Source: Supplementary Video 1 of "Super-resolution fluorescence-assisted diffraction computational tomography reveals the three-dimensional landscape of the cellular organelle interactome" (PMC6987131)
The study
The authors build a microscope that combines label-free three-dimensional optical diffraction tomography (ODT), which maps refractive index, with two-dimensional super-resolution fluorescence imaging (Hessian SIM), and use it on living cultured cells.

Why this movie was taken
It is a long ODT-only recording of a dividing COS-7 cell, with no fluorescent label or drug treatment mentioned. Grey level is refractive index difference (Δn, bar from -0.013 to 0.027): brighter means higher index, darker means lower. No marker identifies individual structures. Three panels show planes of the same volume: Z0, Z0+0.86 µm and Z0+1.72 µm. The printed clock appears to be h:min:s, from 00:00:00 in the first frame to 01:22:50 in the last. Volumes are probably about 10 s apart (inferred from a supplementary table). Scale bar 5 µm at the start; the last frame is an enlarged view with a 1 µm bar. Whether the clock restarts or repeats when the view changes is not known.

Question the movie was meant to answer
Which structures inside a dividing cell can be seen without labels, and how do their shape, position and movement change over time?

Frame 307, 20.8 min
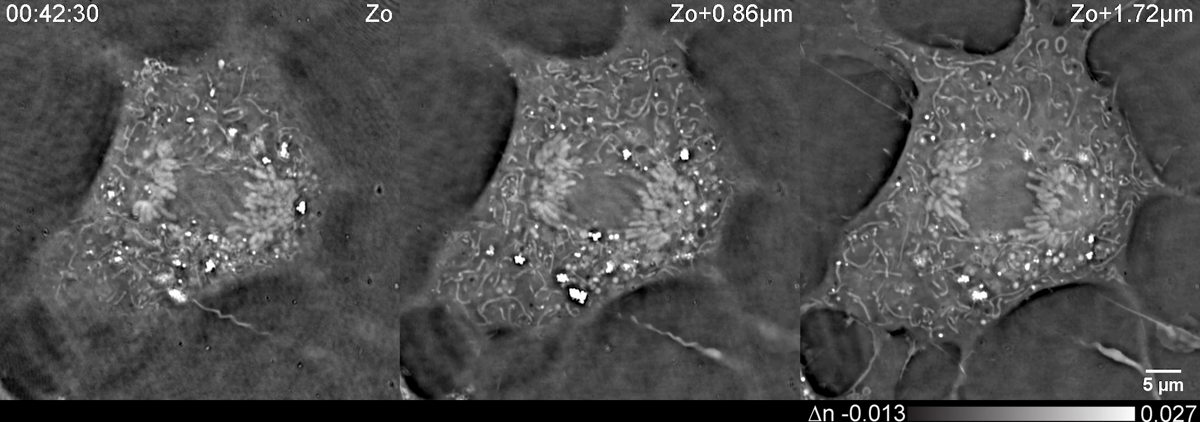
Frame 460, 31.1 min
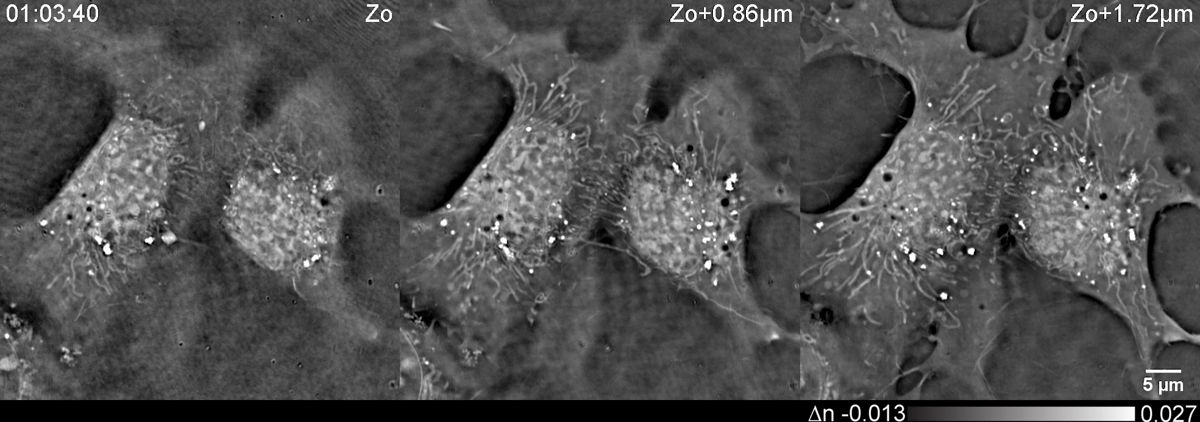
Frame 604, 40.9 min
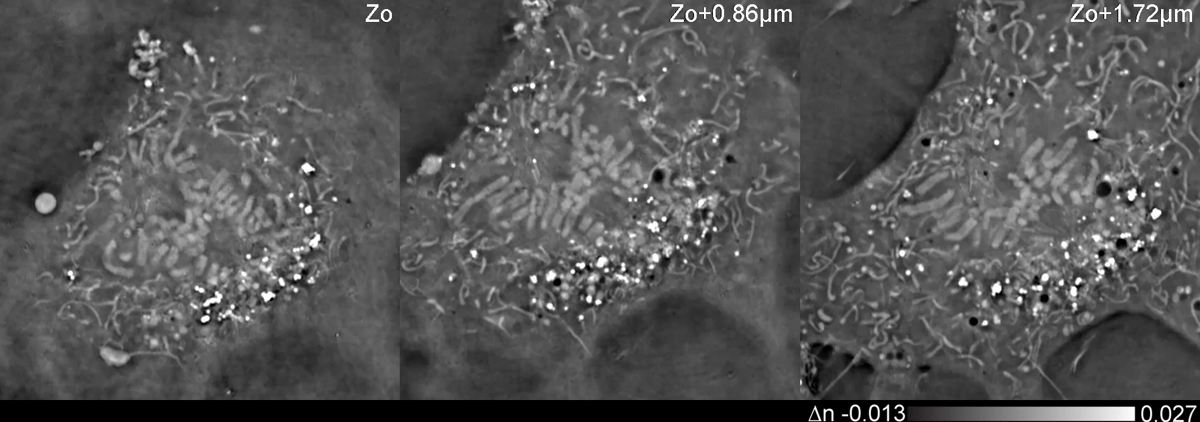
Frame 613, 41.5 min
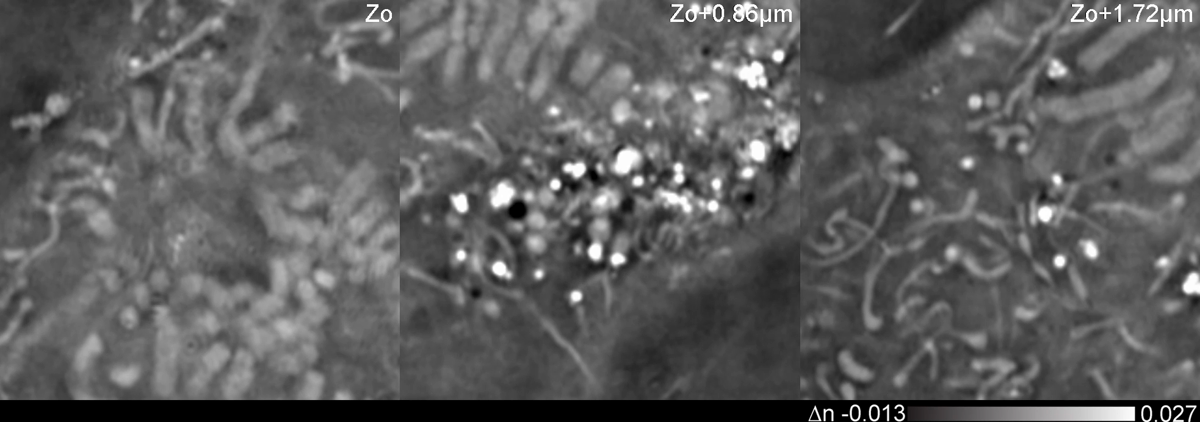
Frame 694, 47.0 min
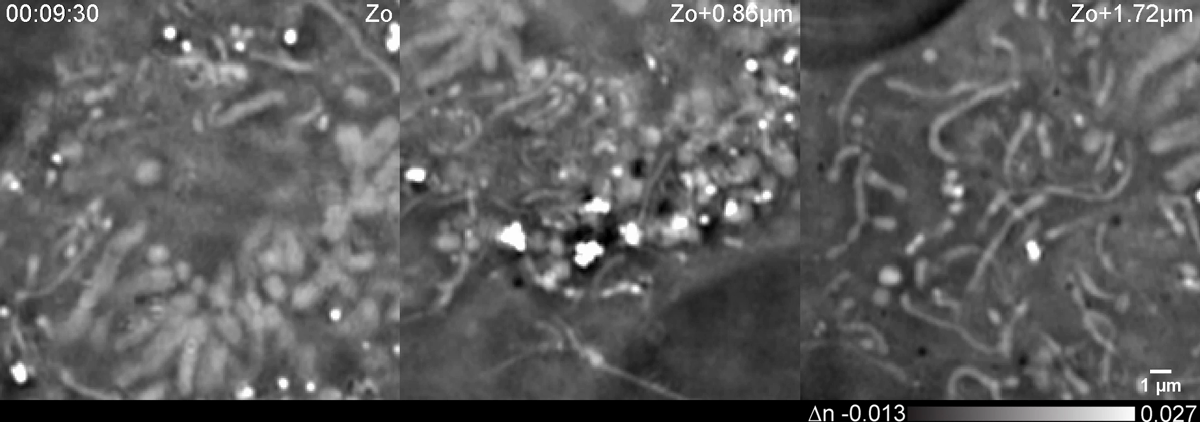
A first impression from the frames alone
The daughters appear to separate by gaps opening inside the division plane, not only by one furrow closing from the edge. Seen: beside the probable midbody a lens-shaped low-index pocket appears at about 01:01-01:03 and lengthens through 01:12:30. A second slit, crossed by strands, lies farther along the same plane toward the opposite margin. Textured cytoplasm still seems to run between pocket and slit at 01:03-01:08. Established: cleavage is normally pictured as ring ingression from the surface. Inference: in such a flat, adherent cell, the sheet joining the daughters may tear or thin in places as they respread, leaving the midbody bridge and cytoplasmic strips that part later. The alternative is two overlapping lamellae with medium trapped between them, or a furrow coming down from above that this plane cuts as a closed pocket.

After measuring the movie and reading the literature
Two edge notches, not tears, separate daughter cells
In the one dividing cell filmed, the two dark holes between the flat daughters begin as notches at opposite cell edges and move towards each other; they look like internal holes because strands and spreading cell sheets later cross their outer ends.

What cannot be tested comes first. There is one division, three planes, and no membrane, myosin or cytosol label. The full z-stack, labelling and photoactivation tests are unavailable, so mechanism is inferred.

The first reader saw a dark lens-shaped pocket and a strand-crossed slit between two separating COS-7 daughters, and suggested that the sheet joining them opens from within. Both gaps are real, but their origin looks different.

In the lowest plane shown (Z0+1.72; legend), 2 of 2 gaps begin as notches of the cell's outer edge: the southern at frames 400-433, the northern at 376-415. The reader's window opens at frame 440, when strands already cross both mouths.

I measured the lowest grey barrier from each gap to open medium. For the southern pocket it matches medium within 3 grey levels in 11 of 11 sampled frames up to 466, including the reader's first appearance, and in 12 of 12 up to 475 at Z0+0.86. Afterwards it is 70-83 in 11 of 12 frames. The control across the material between the gaps reads 88-93 in 10 of 10 early frames. So, in these planes, the reader's own refuting condition is met.

Several measurements limit this. The later barrier is lower than lamella (about 90), so closure is thin or partial; it falls back near medium at 583-592; the northern slit never closes clearly; the control later falls to 68-84, overlapping the closed range. At Z0+0.86 a dark patch lies inside a bright marginal strand at 421-439, the best evidence for the reader. I infer the strand hangs above an open notch, but blur could hide a thin barrier.

The inner tips converge, by about 15 µm from the south and 12 µm from the north, narrowing the gap from about 30 to under 3 µm. This fits furrows entering from two sides, though daughters pulling apart could add to it.

A bright body on the strand later looks like a midbody, and tubules resembling mitochondria fill the last strip. Neither the body's identity nor the strip's continuity is shown.

The paper does not discuss furrow geometry in the text and Fig. 2 or the supplement passages read; Fig. 5 shows an interphase cell. The nearest work, PMC4949487, already reports equal ingression from both sides, less from the substrate side, with retraction fibres and spreading. What remains is a label-free view of the mouths being crossed before the fronts meet, in one cell. None of three other movies opened reaches cytokinesis. I score it low.

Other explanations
1. Tearing or thinning inside the sheet: about 7%. Against: 2 of 2 gaps start at the edge; medium continuity at first appearance. For: the Z0+0.86 patch inside the strand. Needs the full z-stack.
2. Furrow descending from the top, cut as a closed pocket: about 8% as the main cause. Against: an open notch in the lowest plane from frame 400. For: the strip reaches medium level slightly earlier in Z0 (565) than in Z0+1.72 (583), but values bounce and Z0 contains defocus shadow.
3. Overlapping lamellae trapping medium as the origin: about 5%. Against: notches are present before overlap is seen. Late overlap in the strip is not excluded; it needs a membrane label.
4. Reconstruction shadow: explains over-dark rims and clipping (missing core in frequency space), not advancing tips in two planes; under 1% as the whole.

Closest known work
PMC4949487 (opened), nearest: HeLa furrows ingress equally from either side in XY and less from the substrate side under strong adhesion; retraction fibres and post-division spreading are described. Same: two-sided ingression with retraction fibres and respreading. Differs: fluorescence, HeLa. Left as new: only a label-free view in one COS-7 cell of furrow mouths crossed by strands and lamella before the inner fronts meet.
PMC7349700 (opened): edge-started unilateral furrows in multinucleate Dictyostelium that join; 1.7 µm/min.
PMC3749163 (opened): mitochondria enriched at the furrow until completion in HeLa; same as the mitochondria-like tubules in the strip.
PMC3742740 (opened): integrin adhesion at the furrow base; context.
PMC6912651 (opened): label-free tomography of mitotic chromosomes; passages found do not discuss furrows.

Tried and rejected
Tearing inside the sheet: not supported by the connectivity test. Complete sealing of both mouths: not claimed, since barriers stay below lamella level, the south one falls again at 583-592, and the slit stays near medium. Basal-last separation: 565, 574, 583 across planes but noisy, not claimed. Absolute index in the pocket: clipped. First connectivity script failed on an import and was rerun. Zoomed section: its crops do not cover both gaps. Repeat in other movies: none with cytokinesis.

